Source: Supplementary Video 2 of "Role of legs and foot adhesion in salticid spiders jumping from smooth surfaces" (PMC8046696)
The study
The authors film two species of jumping spider, Pseudeuophrys lanigera and Sitticus pubescens, jumping from a glass coverslip towards a fruit fly lure, and examine how the third and fourth legs and the hairy claw tufts on their feet are used.

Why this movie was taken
It is the example jump of S. pubescens; another video shows P. lanigera. No manipulation of the claw tufts is mentioned for it. Title cards introduce the parts: a) is a side view, recorded at 4700 fps and played at 30 fps; the supplement also lists magnified views of a third and a fourth leg from below, through the glass (bright field epi-illumination, no fluorescent marker). In views from below, claw tuft hairs (setae) in close contact with the glass look distinctly darker. The last frame has a 100 µm scale bar. Unsure: the order of the leg views, their frame rates, and whether all views come from the same jump (in the matching figure the third leg is from a different jump).

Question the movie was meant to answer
How do the legs move during a jump from smooth glass, and when and where, if at all, do the third and fourth feet make close contact with the surface?

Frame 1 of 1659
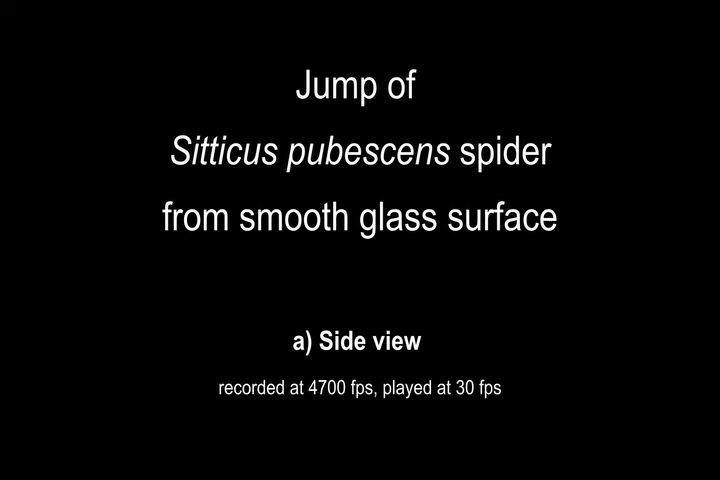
A jumping spider launches itself mainly with its rear two leg pairs, and *Sitticus pubescens* must do so here from glass too smooth for its tarsal claws to hook. As known from other work, spiders lack extensor muscles at two main leg joints, femur-patella and tibia-metatarsus. Muscles in the prosoma raise haemolymph pressure to straighten these joints, while flexors oppose extension and muscles nearer the body help swing the legs. In salticids, the third and fourth legs differ in their share of the thrust between species.

Each foot also carries a claw tuft, a pad of setae whose fine branches end in flattened tips that adhere by intimate contact, probably largely through van der Waals forces. Such hairs typically grip best when sheared in one direction, so a foot pushing backward may not engage them as a pulling foot does. The open question is whether a launching foot resists slipping by tuft adhesion or by friction under load, and which leg pair makes that contact.

No spider is visible yet: the title card only announces the side view, so posture and foot contact are unknown. At 4700 fps slowed about 157-fold, each recorded frame spans roughly 0.2 ms, fine enough to resolve a launch lasting milliseconds.

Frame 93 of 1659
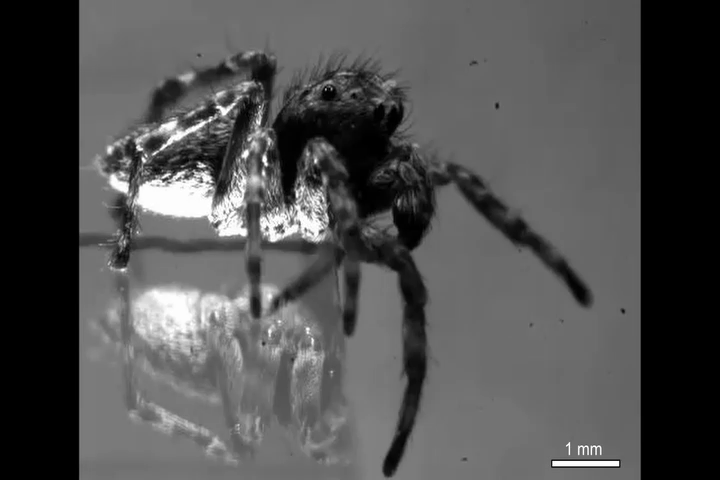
The spider is loaded but apparently not yet launching: it crouches with its hind legs folded, leaving most of their extension stroke available. Each fourth leg rises steeply to a knee level with the top of the prosoma, folds sharply back along the abdomen, then drops to a foot near the abdomen's rear end. Straightening those joints would drive the body forward and up from behind. The near third leg is also bent, but its foot stands out to the side, beneath the body, so it would probably push from closer to the centre of mass.

The forelegs reach past the end of the glass, where the body's reflection stops, and appear to bear no load, leaving support to the legs behind. The flexors are probably holding the hind joints bent while haemolymph pressure builds, though neither can be seen. A single posture cannot show whether extension has begun, and the claw tufts are too small here to judge their contact.

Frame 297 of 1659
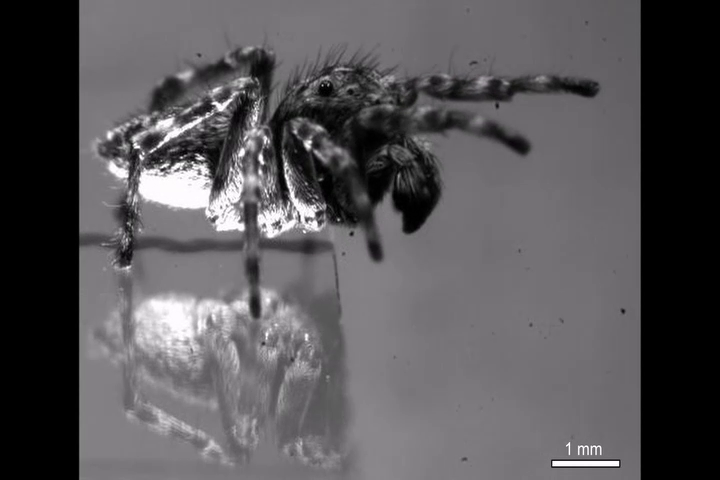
The spider is freeing its front four legs while still loaded on the hind two pairs, so this is preparation rather than launch. Both forelegs swing up slowly at first, then faster, and straighten from a downward reach to nearly horizontal. The near second leg follows, its foot rising and swinging forward off the edge, and a far-side leg, probably the other second leg, is withdrawn. At one recorded image per movie frame, this takes about 43 ms.

Muscles near the body probably lift these legs, and rising haemolymph pressure may help straighten them. The same pressure would reach the hind legs, but their knees stay sharply folded and their feet hold position, consistent with flexors resisting extension there. The underside rises by only about 0.1 mm, late, without forward travel, so it could be a postural adjustment or the first hint of pushing. Forward-held forelegs would be ready to meet prey or a landing surface, and they shift mass forward.

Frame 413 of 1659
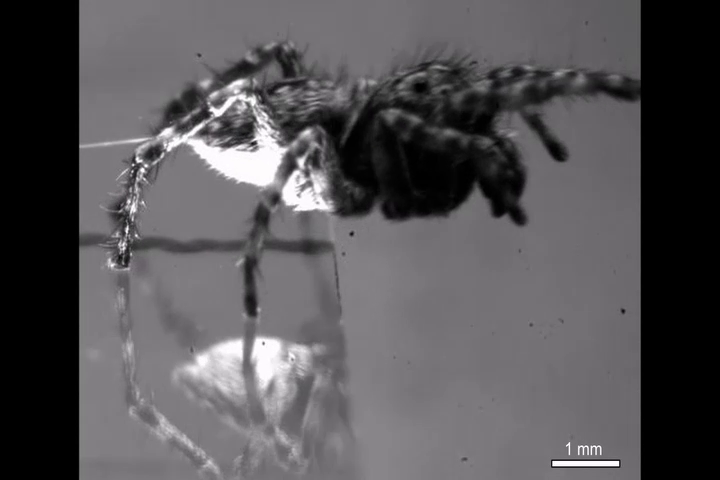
The launch has begun: the third and fourth legs now drive the body forward over feet that stay planted. For about 16 ms the trunk held nearly still while the forelegs rose and the second legs swung forward, so the earlier 0.1 mm rise was probably postural. The body then crept about 0.3 mm in 4 ms and moved roughly another 1 mm in the next 4 ms, rising far less than it advanced.

The near fourth leg's femur swings forward about a nearly stationary knee, opening the femur-patella joint, while the near third leg tips forward over its foot. Haemolymph pressure probably supplies the extension as flexors relax, with proximal muscles swinging the legs backward relative to the body. Both pairs could contribute, but motion alone cannot apportion force. The feet hold without obvious slip, though friction and tuft adhesion would look alike here.

A straight thread, probably the dragline, trails behind the abdomen.

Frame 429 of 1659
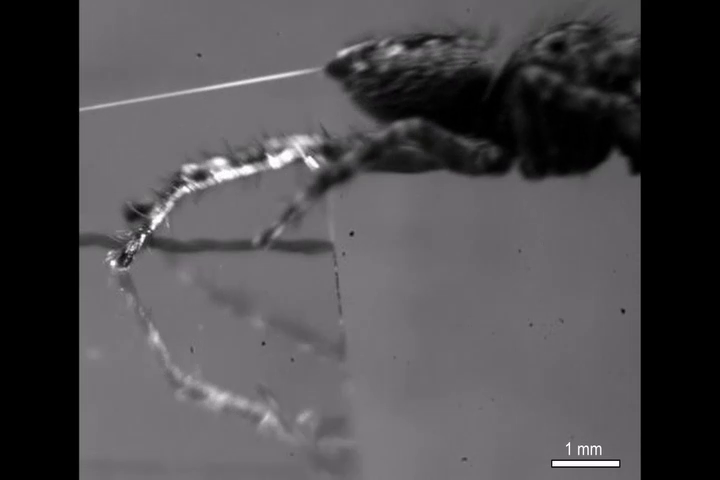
The thrust is passing to the fourth legs: the near third foot leaves the glass first, about 1 to 2 ms into this 3.4 ms interval, while the near fourth foot stays planted to the end. The body travels about 2 mm forward and 0.5 mm up, averaging roughly 0.6 m/s and perhaps still gaining speed after the third foot releases. The fourth leg unfolds from a sharply bent knee to a shallow arch, so haemolymph pressure is probably still driving femur-patella extension.

The third foot lifts and swings back by about 0.4 mm before being carried forward with the body. That fits a leg still extending as its load disappears, though a brief slip at release cannot be excluded. Its knee is not fully straight, so contact apparently ended before its stroke did.

The near fourth foot shows no obvious slip as its leg tilts low, which should demand more grip; the far one may be starting to move. The dragline lengthens behind the spinnerets.

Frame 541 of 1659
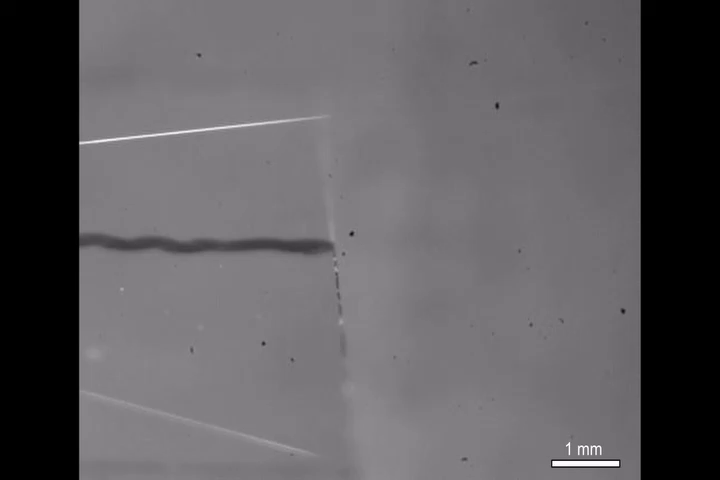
The spider is now airborne, and the fourth legs have delivered the last push. The far fourth foot, which travels with the body from the start, had already released or did so at once. The near fourth foot probably followed within about 1 ms: 4 ms in, it has moved nearly 2 mm forward and sits well clear of its reflection. Its leg is then almost straight, so unlike the third leg it used nearly its full extension stroke before losing contact.

The body leaves at roughly 0.6 m/s, about 15–20° above horizontal, close to the 0.67 m/s reported for this species in earlier work (PMC5940701). The trailing foot keeps that forward speed until out of view, as expected once thrust has ended.

The dragline stays behind, first lifting with the spinnerets, then sinking to a shallower angle. If it runs straight to the spider, this fits a flattening or descending flight path. The view is then held as a still image from about 14 ms into the interval, so the thread's apparent rest says nothing about flight or landing. Whether claw tufts engaged awaits the views from below.

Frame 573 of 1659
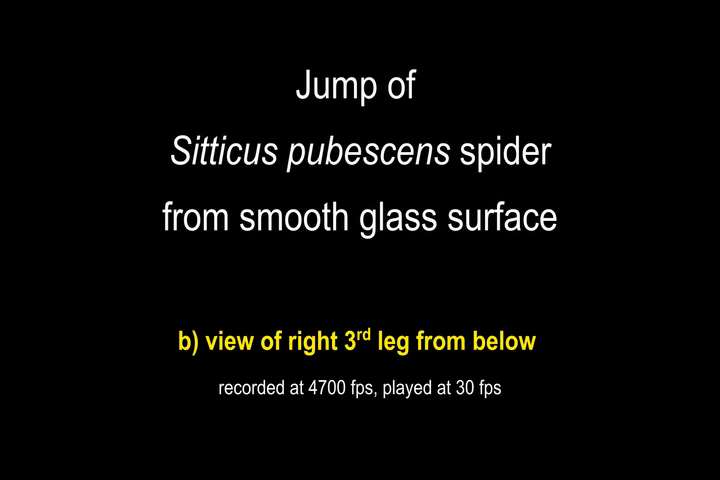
No spider is in view here: the card moves from the jump seen from the side to the right third foot seen through the glass, so nothing new has happened to the animal. This is the leg that left the glass first in the side view, probably the same right leg, since the spider faced so that its right side should have been toward the camera. The jump may be a different one, so the timings should not be merged.

From below, setae in close contact should look darker, which can separate what the side view could not. Tuft tips that stay dark and fixed through the push would support adhesive grip. A foot pressing with few dark tips, or with tips that slide, would point to friction or to other parts of the tarsus. The side view's third-leg push lasted roughly 10 ms, or about 45 images at this card's 4700 fps, enough to follow contact forming, shifting and peeling.

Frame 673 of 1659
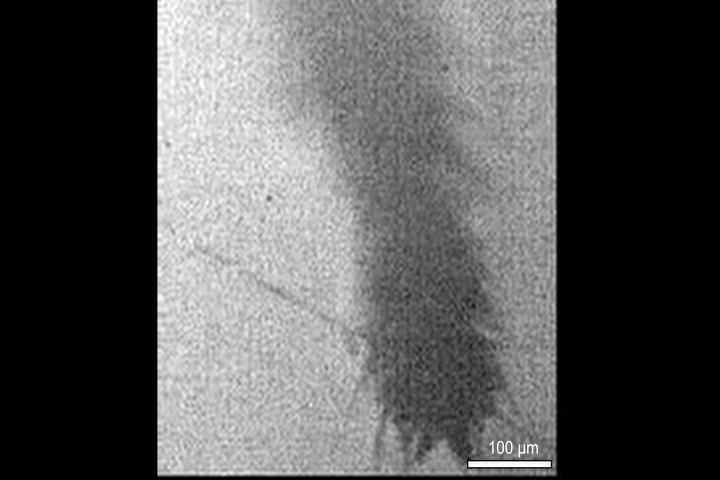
The third foot is now seen through the glass, apparently resting on or just above it with its tarsus inclined. The distal end is darkest and has the sharpest edges, while the shaft fades and blurs toward the body as it rises out of focus. That posture would bring the claw tuft at the tip close to the surface.

The tip, roughly 150 µm across, ends in a ragged fringe of pointed bundles, probably tuft setae and neighbouring hairs. It is darker than the shaft, but I see no crisp patch of much darker tips, so close contact could be partial or absent; shading from the tarsus itself would also darken it. A thin line reaches about 200 µm from one side of the tarsus, and a fainter segment continues roughly in line beyond the other side. It therefore probably passes under the foot as a silk strand or scratch on the glass and is not a hair of the leg.

This is the first view of the foot, so one image cannot show whether it is loaded, slipping or already pushing.

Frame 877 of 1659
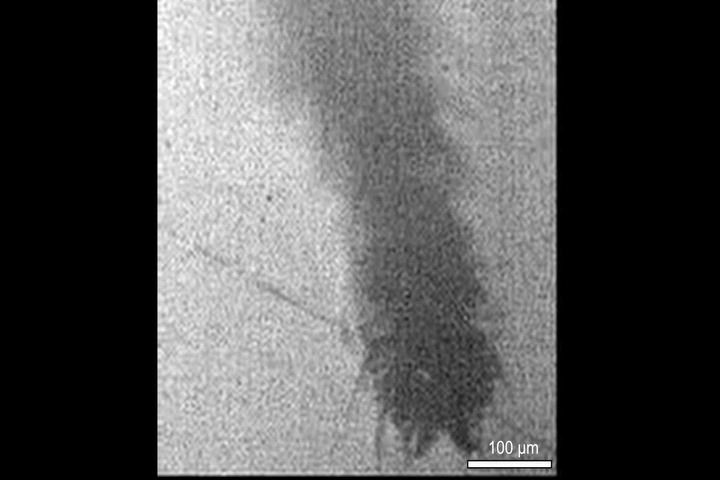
The third foot is changing its loading posture around a planted tip, with no launch stroke yet. The tarsal shaft swings gradually sideways, by roughly 20 µm about 400 µm from the tip, while the terminal hair bundles hold position against fixed specks on the glass. If each frame is one image at 4700 fps, this takes about 43 ms, much slower than the side-view push and comparable with its foreleg-raising phase.

The shaft also pales and blurs closer to the tip, leaving the broad distal end as a better-defined dark area. The tarsus is therefore probably tilting up, concentrating support on the foot's end as the body shifts. The fixed tip fits friction or tuft grip equally well, since no crisp cluster of much darker setal tips appears; faint contacts could be lost in the noise.

The thin line stays put as the shaft swings past it, as a strand or scratch on the glass would.

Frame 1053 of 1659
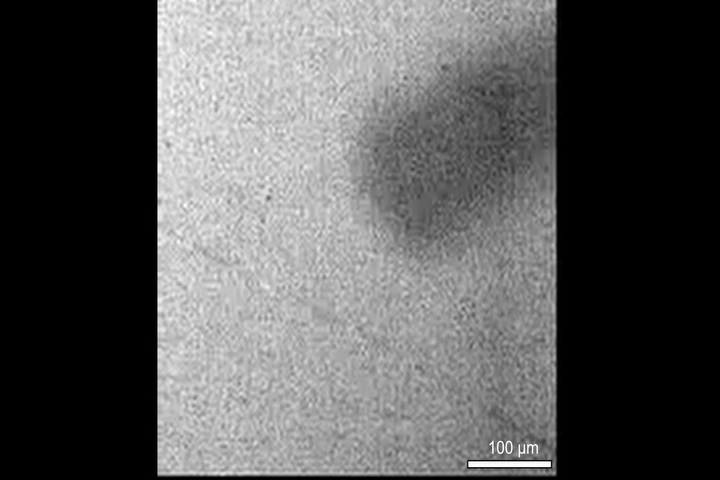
The third foot is drawn inward over the glass, holds again, and only then releases, with nothing to show its claw tuft anchored by dense close contact. The terminal hair bundles hold to within about 5 µm for some 20 ms. Over the next 9 ms they move about 70 µm toward the leg's base, at up to roughly 12 mm/s, keeping fairly sharp edges, so the foot is probably sliding over the glass or barely above it.

The inward travel then stops for about 5 ms. The tarsal bristles come into focus as the tarsus tilts low, the fringe spreads, and the tip creeps some 35 µm rearward while the leg turns. Within the last 1–2 ms the foot swings round, blurs and leaves the surface.

The tarsus points sideways across the line of the jump, so the inward shift is what a pulling foot would do if it lost grip; being dragged as it unloads would look similar. In climbing tarantulas, claw tufts make contact when a leg pulls (PMC4736027). Here the pause after the slide hints at renewed grip, but no distinctly darker setal spots appear before, during or after it. Friction, or sparse and brief tuft contacts, could hold it.

The thin line loses its portion nearest the foot as the slide begins while a far fragment stays, fitting silk partly pulled off the glass.

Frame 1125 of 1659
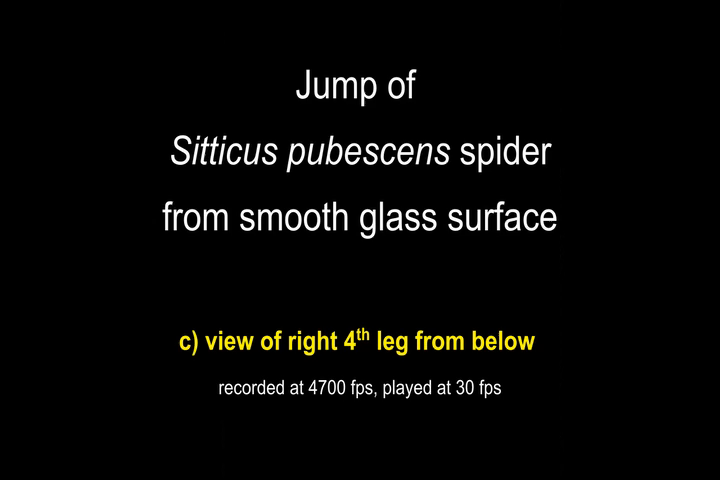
The third foot has finished its part: within about 0.9 ms of the previous frame it is gone from view. Its tip had at least about 230 µm to cover, so it moved at roughly 0.25 m/s or faster, unless it rose out of focus first. This fits a leg carried off with the accelerating body, with no sign of setae holding it back. Recording ends about a millisecond later and the last image is held still, so it cannot show whether the foot returns. The glass keeps its specks and a faint remnant of the thin line, with no visible footprint. That is weak evidence about contact: another jumping spider's tufts leave fluid trails of minute droplets on glass (PMC3102731), which this noisy view would probably miss.

The card now introduces the right fourth foot, also at 4700 fps. In the side view a fourth leg pushed longest and tilted lowest, when the horizontal share of its push probably grew relative to the load pressing it down. If any foot here needs tuft adhesion to avoid slipping backward, this is the likelier one. Dark setal tips that stay fixed until release would support that.

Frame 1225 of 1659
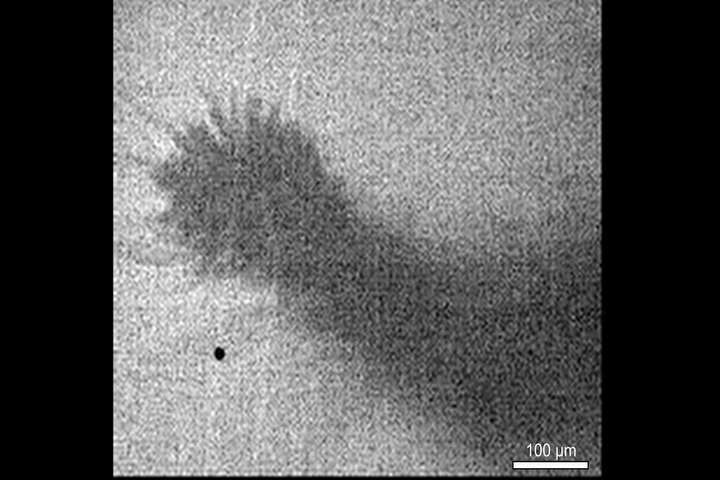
The fourth foot now rests on or very near the glass with its claw tuft spread, but the setae show no clear sign of dense adhesive contact. The distal end fans out to roughly 200 µm across, and separate pointed hair bundles fringe its tip and one flank. These are sharper than the shaft, which blurs toward the body as the tarsus rises out of focus, so the foot's end is probably bearing on the surface.

The tuft is no darker than the shaft, and no crisp cluster of much darker setal tips stands out within it. The hairs may therefore hover just off the glass or touch only sparsely, although noise could hide faint contacts. The fan looks broader than the third foot's tip, which could reflect pressing, a flatter posture or simply a different viewing angle.

This first image cannot show loading or slip. The compact dark spot beside the foot, probably a speck on the glass, gives a reference for detecting backward sliding once the push starts.

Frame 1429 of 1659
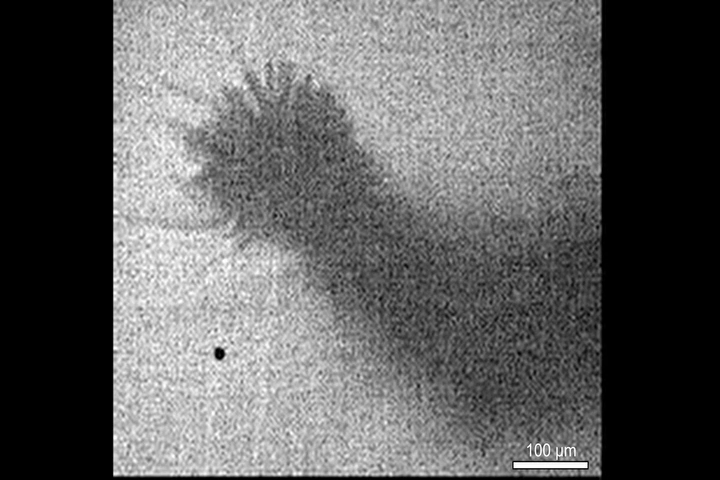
The fourth foot is shifting sideways over the glass, so its claw tuft is not anchored, at least not by contacts that stay put. Against the fixed speck, the splayed hair bundles move about 60 µm, mostly across the tarsal axis, in about 43 ms if each frame is one image at 4700 fps. They barely move for the first 14 ms or so, then creep steadily at roughly 2 mm/s. The tarsus also turns slightly, probably swung by joints nearer the body as posture changes.

That is far slower than the launch, so this looks like preparation rather than thrust. The fringe travels as a unit, staying fairly sharp and keeping its fan shape, with no darker tips left behind or dragged along. The setae therefore probably slide lightly or hover just off the glass, though sparse contacts that slide or repeatedly reattach could escape the noise. My earlier reading that the foot bore weight is now less certain, and a shift this small could have been missed in the side view.

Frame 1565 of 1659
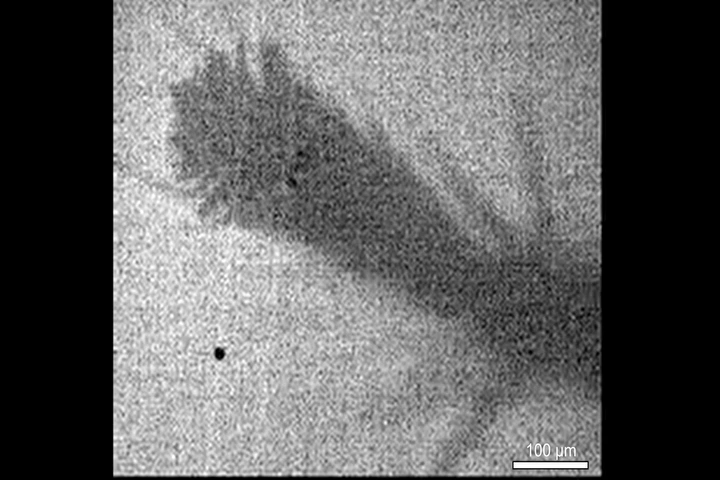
The fourth foot now bears down and brings claw tuft setae into close contact, apparently as it starts to push. For about 15 ms it hardly moves. The fan's far edge then broadens and shifts about 40 µm outward, away from the body, within some 5 ms, while the shaft swings to stand more across the line of the jump. Small, distinctly darker spots appear during this shift and multiply for the next few milliseconds to about 20, in groups on both sides of the tuft's proximal part, not at its fringe. They were not visible before, which supports the earlier reading that the setae hovered or touched only lightly.

Once formed, the spots stay within about 10 µm, so these setae are planted. During the last 5 ms the shaft swings back by roughly 30° and sharpens, so the leg is probably tilting low over the glass. In the final 1–1.5 ms most spots fade, and by the end only a group on one side remains, suggesting that contact peels progressively as load shifts. In climbing tarantulas, hairs proximal to the claw tuft likewise touch down when a leg pushes, whereas the tuft itself engages when it pulls (PMC4736027).

These contacts last about 8 ms and probably help resist backward slip, but whether through adhesion or load-dependent friction is unclear; release has not yet been seen.

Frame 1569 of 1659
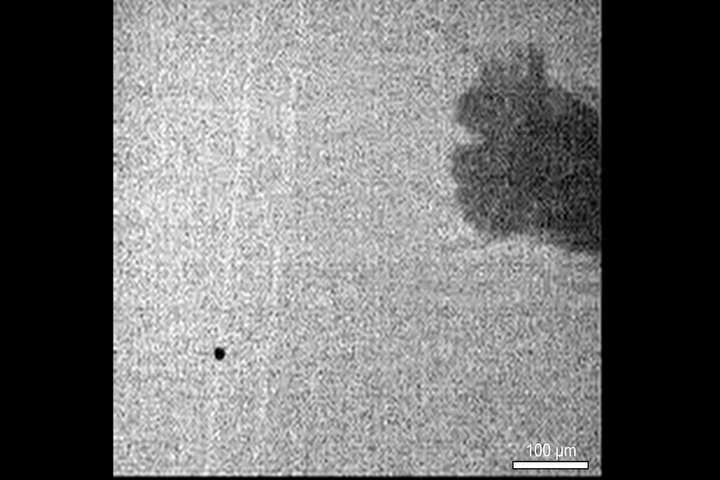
The fourth foot has released, and the last of its close setal contacts are gone. The remaining dark spots in the proximal tuft disappear within about 0.6 ms at most, the end of a peeling that had already cleared the other side. The foot is then drawn toward the body, first by some 60–70 µm and then about 300 µm more in 0.6 ms, at nearly 0.5 m/s. If the body leaves about as fast as in the side view, roughly 0.6 m/s, the foot is being picked up by the departing body as the leg nears full extension.

There is no backward skid at release, so the foot probably held until thrust ended. Being drawn forward reverses the shear on the setae, a direction that often engages adhesive hairs, yet no new dark tips appear and none lag behind. The tuft, still fanned and now notched into two lobes, probably lifts off too quickly to reattach. Contact that builds during the push and peels as the leg straightens would suit grip governed by load and shear direction, but friction and adhesion remain hard to separate.

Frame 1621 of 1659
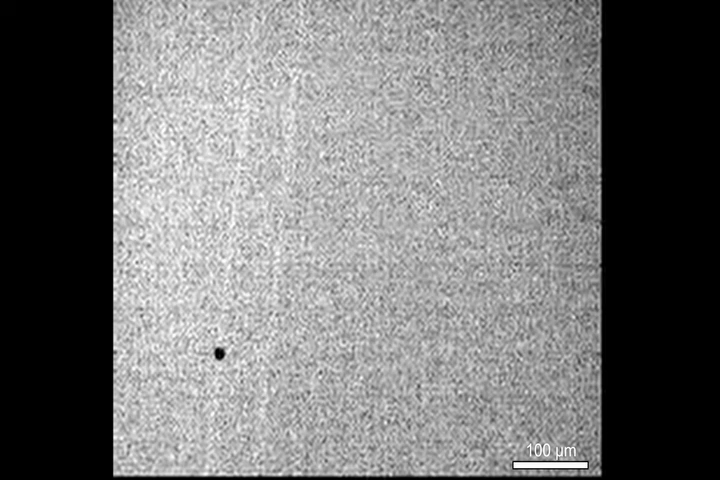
The fourth foot is fully clear: it is gone within about 0.9 ms of the previous frame. Its tip had roughly 200 µm to cover, so it moved at about 0.2 m/s or more unless it first rose out of focus. That is compatible with the near 0.5 m/s at release and with a leg towed by the airborne body. The recording ends about a millisecond later and its last image is held, so nothing can be said about the foot's later path.

The reference speck has not moved, and no setae or film are visible on the glass where the foot pushed. The proximal contacts therefore parted without an obvious trace. This does not show that they were dry, since spider tufts, including a jumping spider's, can leave fluid as minute droplets (PMC3102731), nor does it separate adhesion from friction.

Together, the views suggest a division of labour. The third foot leaves early, after sliding inward, with no detectable dense contact. The fourth pushes longest and lowest, and engages proximal setae only during thrust, probably enough to prevent slipping without hindering take-off.

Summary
*S. pubescens* launches with its third and fourth legs, probably straightened by haemolymph pressure as flexors relax. In the side view, at 4700 fps, the spider crouched with folded hind legs (frame 93) and took about 43 ms to raise its forelegs and free its second legs (frame 297). After about 16 ms of near stillness, the trunk crept about 0.3 mm in 4 ms and then surged. The near third foot left about 1–2 ms after frame 413. The near fourth foot stayed planted through frame 429 and left probably within 1 ms more, its leg almost straight. The body departed at about 0.6 m/s, 15–20° above horizontal, trailing a probable dragline; earlier work gives 0.67 m/s for this species (PMC5940701).

From below, the third foot held position, slid about 70 µm toward the body in 9 ms, held again for about 5 ms and lifted (frames 877–1053). The fourth foot crept sideways for about 43 ms (frames 1225–1429). It then bore down, with proximal setae in close contact for about 8 ms; these peeled away over the last 1–2 ms before release (frames 1565–1569). Each view ends on a held still image, so nothing after departure is recorded. The views may show different jumps.

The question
The movie answers partly. It shows leg movement clearly (frames 297–541): the front legs are freed, both hind pairs push, and the third foot leaves before the fourth. Close contact is less certain. I saw no distinctly darker setal spots in the third foot (frames 673–1053), although noise could hide sparse contacts. The fourth foot showed none at first (frames 1225–1429), then up to about 20 small dark spots in the proximal tuft during the push, fewer by frame 1565 and none at release (frame 1569). It did not skid backward at release.

Those contacts probably aid grip. In the study's companion jumps of this species, feet whose claw tuft setae were removed slipped in both leg pairs, and an ablated fourth foot slid backward while the intact one held. Tufts therefore matter even where contact is hard to see, as in the third foot. This movie alone cannot separate adhesion from load-dependent friction, measure either leg's force, or show whether one spider's example is typical.

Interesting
The fourth foot crept sideways by about 60 µm at roughly 2 mm/s before it bore down. The spider may keep its tuft disengaged while adjusting its stance, engaging setae only under thrust. The movement is clear, but its purpose is a guess. Synchronised side and bottom views on a force-sensing plate could show whether contact follows load or tarsal angle.

The third foot slid inward, toward the body. That suggests its leg pulls sideways on the glass while the fourth pushes backward, so the two feet may load opposite parts of their tufts. I am fairly sure of the slide, much less of the pull. Earlier authors thought the third leg's contribution negligible in this species (PMC5940701). In the side view it left the glass with its knee still bent, while the fourth nearly used its full stroke. Force recordings from each foot, with joints tracked in three dimensions over many jumps, would test this.

A thread, probably the dragline, lengthened behind the spinnerets from launch. It could brake or steady the spider: stabilising silk has been proposed for salticids, but jumps of another species gave no strong evidence for it (PMC5940701). No such effect is visible here. Comparing body pitch and deceleration in jumps with and without a dragline would test it.

